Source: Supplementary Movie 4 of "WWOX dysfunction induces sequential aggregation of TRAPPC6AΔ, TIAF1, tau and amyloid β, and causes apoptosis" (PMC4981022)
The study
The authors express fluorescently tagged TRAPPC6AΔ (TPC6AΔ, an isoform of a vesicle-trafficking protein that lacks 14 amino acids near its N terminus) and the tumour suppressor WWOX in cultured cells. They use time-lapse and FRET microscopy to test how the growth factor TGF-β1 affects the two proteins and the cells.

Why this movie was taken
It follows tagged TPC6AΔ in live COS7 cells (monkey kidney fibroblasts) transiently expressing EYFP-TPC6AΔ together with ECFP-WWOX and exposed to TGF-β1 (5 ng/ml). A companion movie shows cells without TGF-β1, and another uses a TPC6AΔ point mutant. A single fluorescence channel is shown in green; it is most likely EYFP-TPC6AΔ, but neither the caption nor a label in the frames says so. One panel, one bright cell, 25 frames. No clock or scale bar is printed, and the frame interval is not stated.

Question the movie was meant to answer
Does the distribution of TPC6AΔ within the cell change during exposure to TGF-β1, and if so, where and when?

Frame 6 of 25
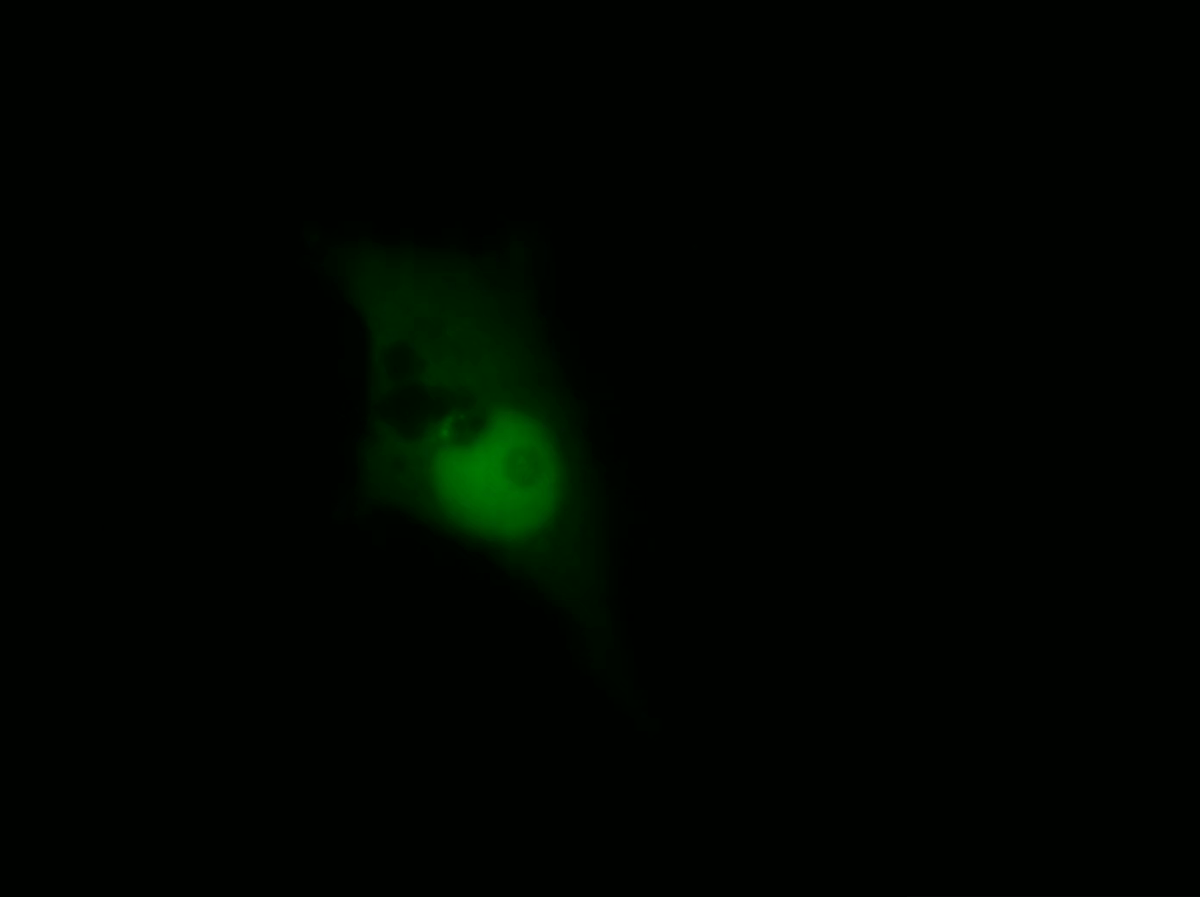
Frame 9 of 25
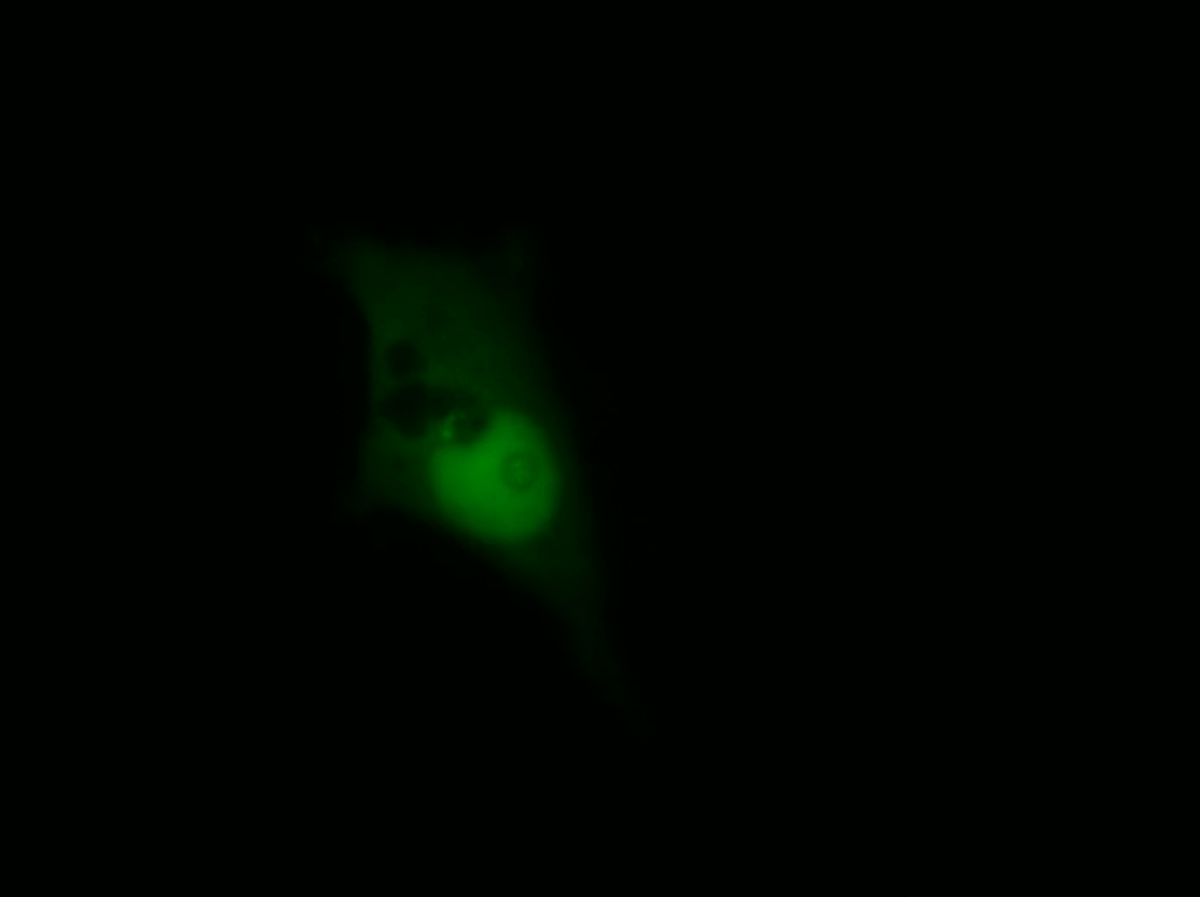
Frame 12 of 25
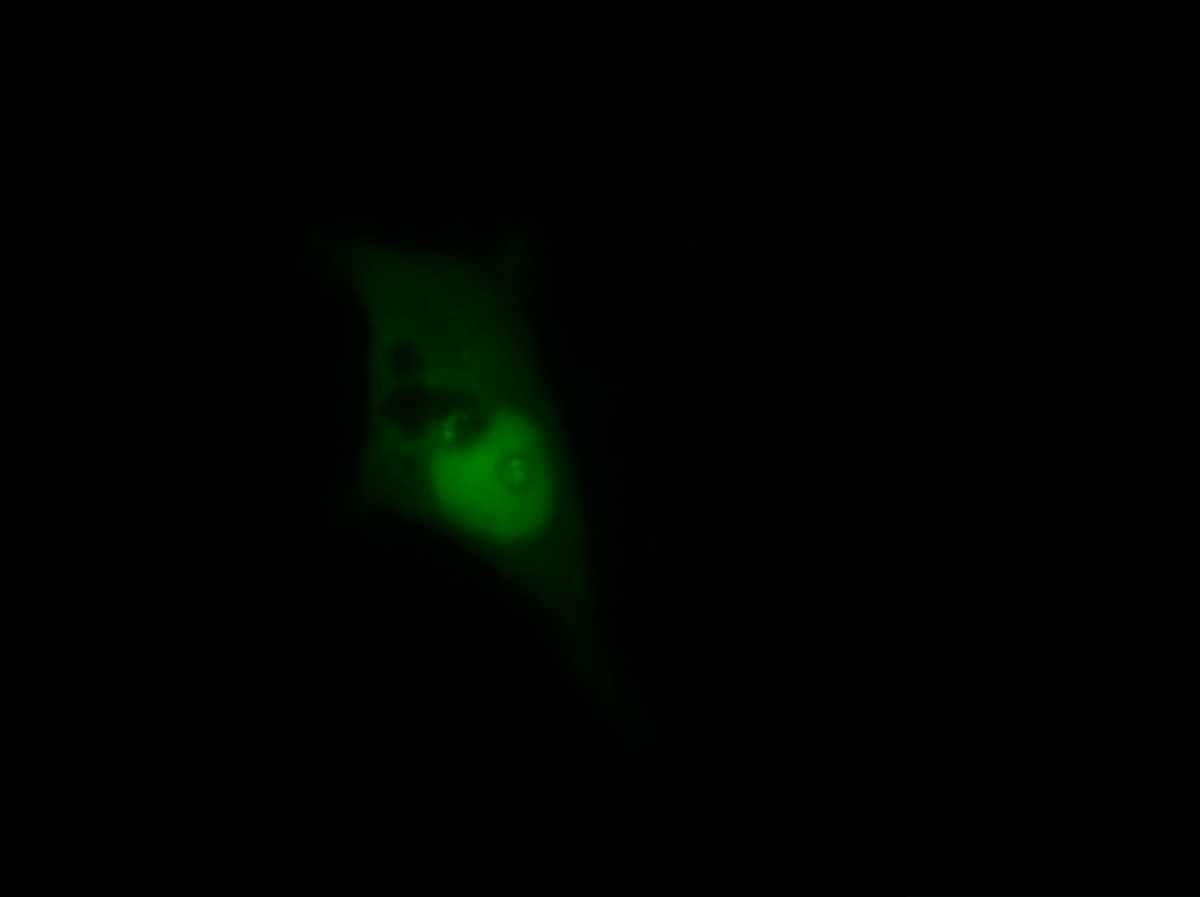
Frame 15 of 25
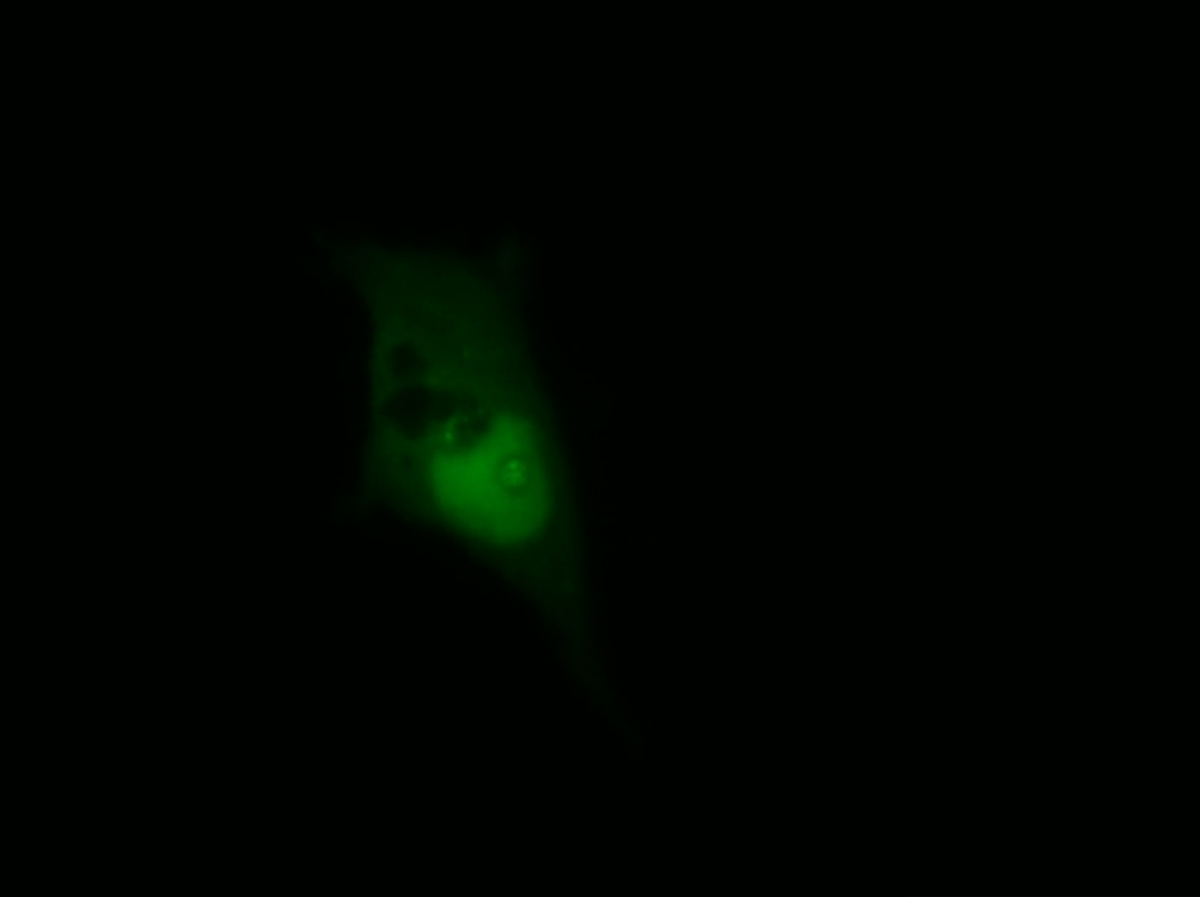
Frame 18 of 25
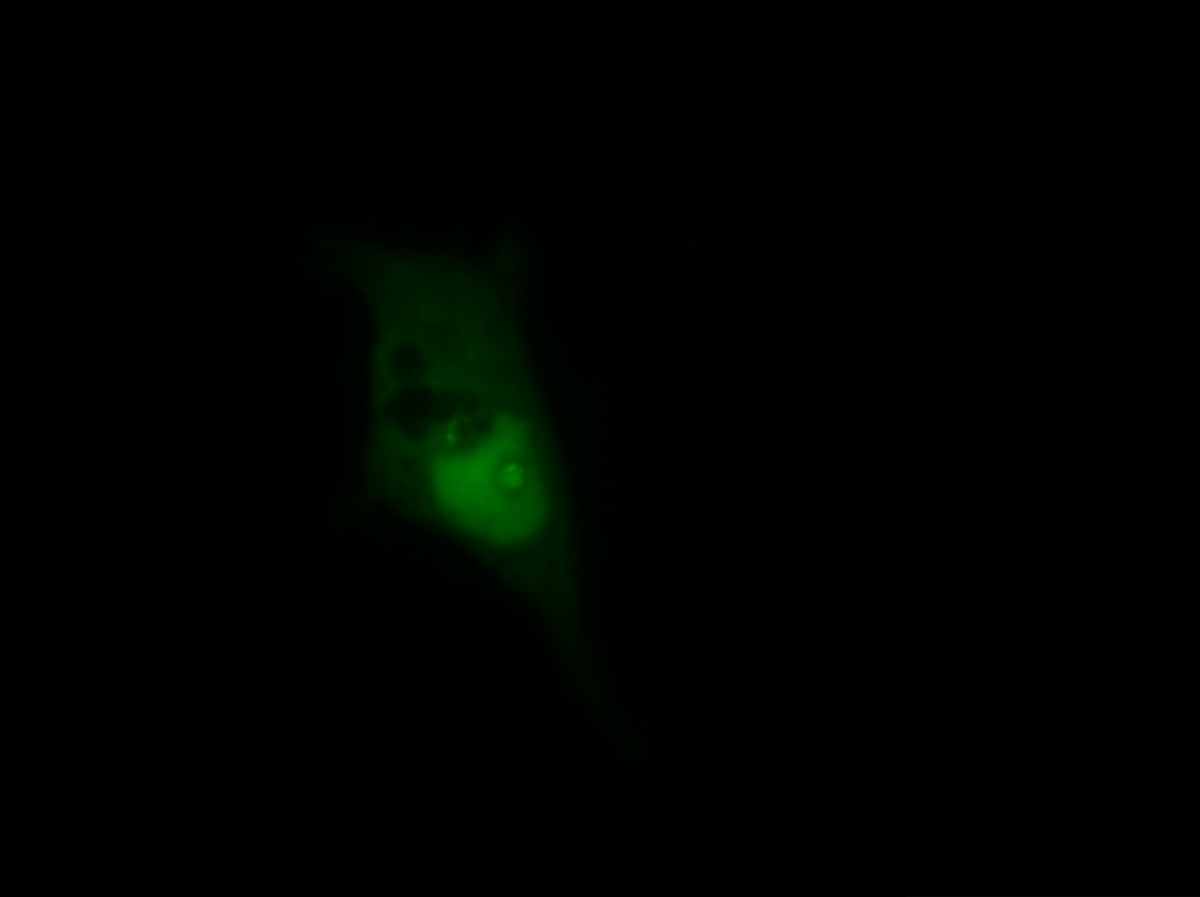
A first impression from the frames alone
The nucleolus fills from inside while its outer zone stays dim. Seen: the nucleolus starts as a smooth dim disc (frames 1 and 5), gains texture at frames 6-7 and distinct foci by frame 9. It ends as a bright interior inside a persistent dim zone. A soluble protein simply gaining access should raise the whole nucleolus or the outer zone first. Inference: internal binding sites (perhaps fibrillar centres, dense fibrillar component or intergenic-spacer RNA) gained affinity for the protein, while the outer zone stayed permeable but non-binding. A trafficking-protein isoform occupying an inner nucleolar layer is not predicted by TRAPP function. One cell, no control and no compartment marker, so TGF-β1 is not shown to be the cause.

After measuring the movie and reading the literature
Protein collects inside nucleolus at fixed inner spots
In one cell given TGF-β1, a tagged trafficking protein first kept out of the nucleolus builds up at a few fixed spots in its core, while the surrounding dim rim gradually fades.

The decisive tests (compartment markers, FRAP, z-stacks, a tag-only TGF-β1 control) cannot be run on these files, and the one available repeat test of layering went against it. What follows is one nucleolus in one cell.

In that cell the nucleolus first excludes TPC6AΔ and then accumulates it from the core. In frame 1 the inner nucleolus has 0.76 of the adjacent nucleoplasmic signal. Over frames 6-19 its signal rises 29% in absolute terms while the nucleoplasm falls 11%, so this is real gain. After frame 19 the core slips slightly and the rising ratio mostly reflects dimming elsewhere.

The core leads the rim: through frame 12 the fitted outer zone stays near 0.8 of nucleoplasm while the inner zone goes from 0.83 to 1.05. The foci are fixed: the frame-15 pattern is recognisable from frame 8 to frame 25 and absent from frame 1. Growth at fixed places suggests capture at internal sites; changed affinity is inference.

The first reader was too strong on the rim. With the nucleoplasmic gradient divided out, its dip shrinks from 0.86 at frame 6 to 0.97 at frame 25, and on the image-right side it is not separable. In late frames a second zone barely improves the fit. The onset is unresolved, because frames 2-4 are defocused and frame 5 nearly black. Focus does not explain the change.

Nucleolar brightening repeats in 1 of 5 other movies, in 1 of 2 cells of Movie 7, where it reaches about 1.75 times its surroundings and is gone by frame 12. There the profile falls smoothly with no dim rim, so the rim repeats in 0 of 1. Nucleoli stay dim without TGF-β1 (one movie, two nuclei; one nucleolus measured) and in the single S35G cell until it collapses. They also stay dim in Movies 3 and 8, so filling is not universal, although channel or treatment is ambiguous in those two.

The paper already reports nucleolar relocation and self-aggregation in this very cell, and Fig 5e shows core and rim. Figures 1, 2 and 3 add no sub-nucleolar detail. What is left is the interior-first order and fixed foci. These resemble a known kind of event, protein collecting in nucleolar cavities as intranucleolar bodies or aggresomes, sometimes through overexpression. I prefer that; binding to fibrillar centres or the dense fibrillar component is the main rival. Intergenic-spacer RNA and TGF-β1 as cause are not established.

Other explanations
(a) Binding to normal inner compartments (fibrillar centres or dense fibrillar component), about 0.25. For: few fixed foci in the interior. Against: the whole core also brightens. No marker, so not separable.
(b) Nucleolar reorganisation in a stressed, shrinking nucleus (14,440 to 12,261 px), about 0.1 as sole cause. Against: shrinkage should concentrate nucleoplasm too, and that falls.
(c) Foci hidden at first by focus or exposure, under 0.05: frame 1 is as sharp as later frames and its pattern is at null. Another plane cannot be fully excluded without z-stacks.
(d) Bleaching alone, under 0.03: excluded for frames 6-19 by absolute gain; it explains most of the ratio rise after 19.
(e) EYFP tag effect: no tag-only TGF-β1 movie was seen; Fig 5h (TGF-β2) shows EYFP alone without a bright nucleolus at 4 h.
(f) Intergenic-spacer RNA as the site: untested.

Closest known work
Nearest: PMC4981022 (source, opened): same cell, nucleolar relocation and aggregation, image of core and rim. Left as new: the measured interior-first order and the fixed positions of the foci, in one nucleolus.
PMC6497782 (opened, passages): review; extranucleolar proteins collect in nucleolar cavities as intranucleolar bodies, aggresomes or A-bodies. Same kind of event; other proteins and stresses.
PMC6881480 (opened, passages): review; foci distinct from known layers appear first, can fuse, then mature; rIGSRNA involved. Same: foci first. Differs: acidosis or heat; here the foci stay put.
PMC4414138 (opened, passages): same group; TPC6AΔ and wild type aggregate in the nucleolus upon TGF-β1; no layering in those passages.
PMC11014278 and PMC4650446: search-result openings only. PMC3771955 could not be opened.

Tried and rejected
Focus, exposure, saturation and bleaching as full explanations. Foci already in frame 1. Frame 5 as proof of a smooth disc: too dim. Frames 6-7 as the start of the fixed foci: within null. My earlier uncorrected sector minima (0.85-0.93 at frame 25) as proof of a lasting rim: rejected, partly the nucleoplasmic gradient; corrected mean is 0.97. The rim repeating in Movie 7: measured, no dip. Movie 8 as a clean counterexample: the text cites Video 8 for both TGF-β1 and CCCP. Movie 3: the channel may show WWOX or FRET, not TPC6AΔ. Times matched to frames only by eye.

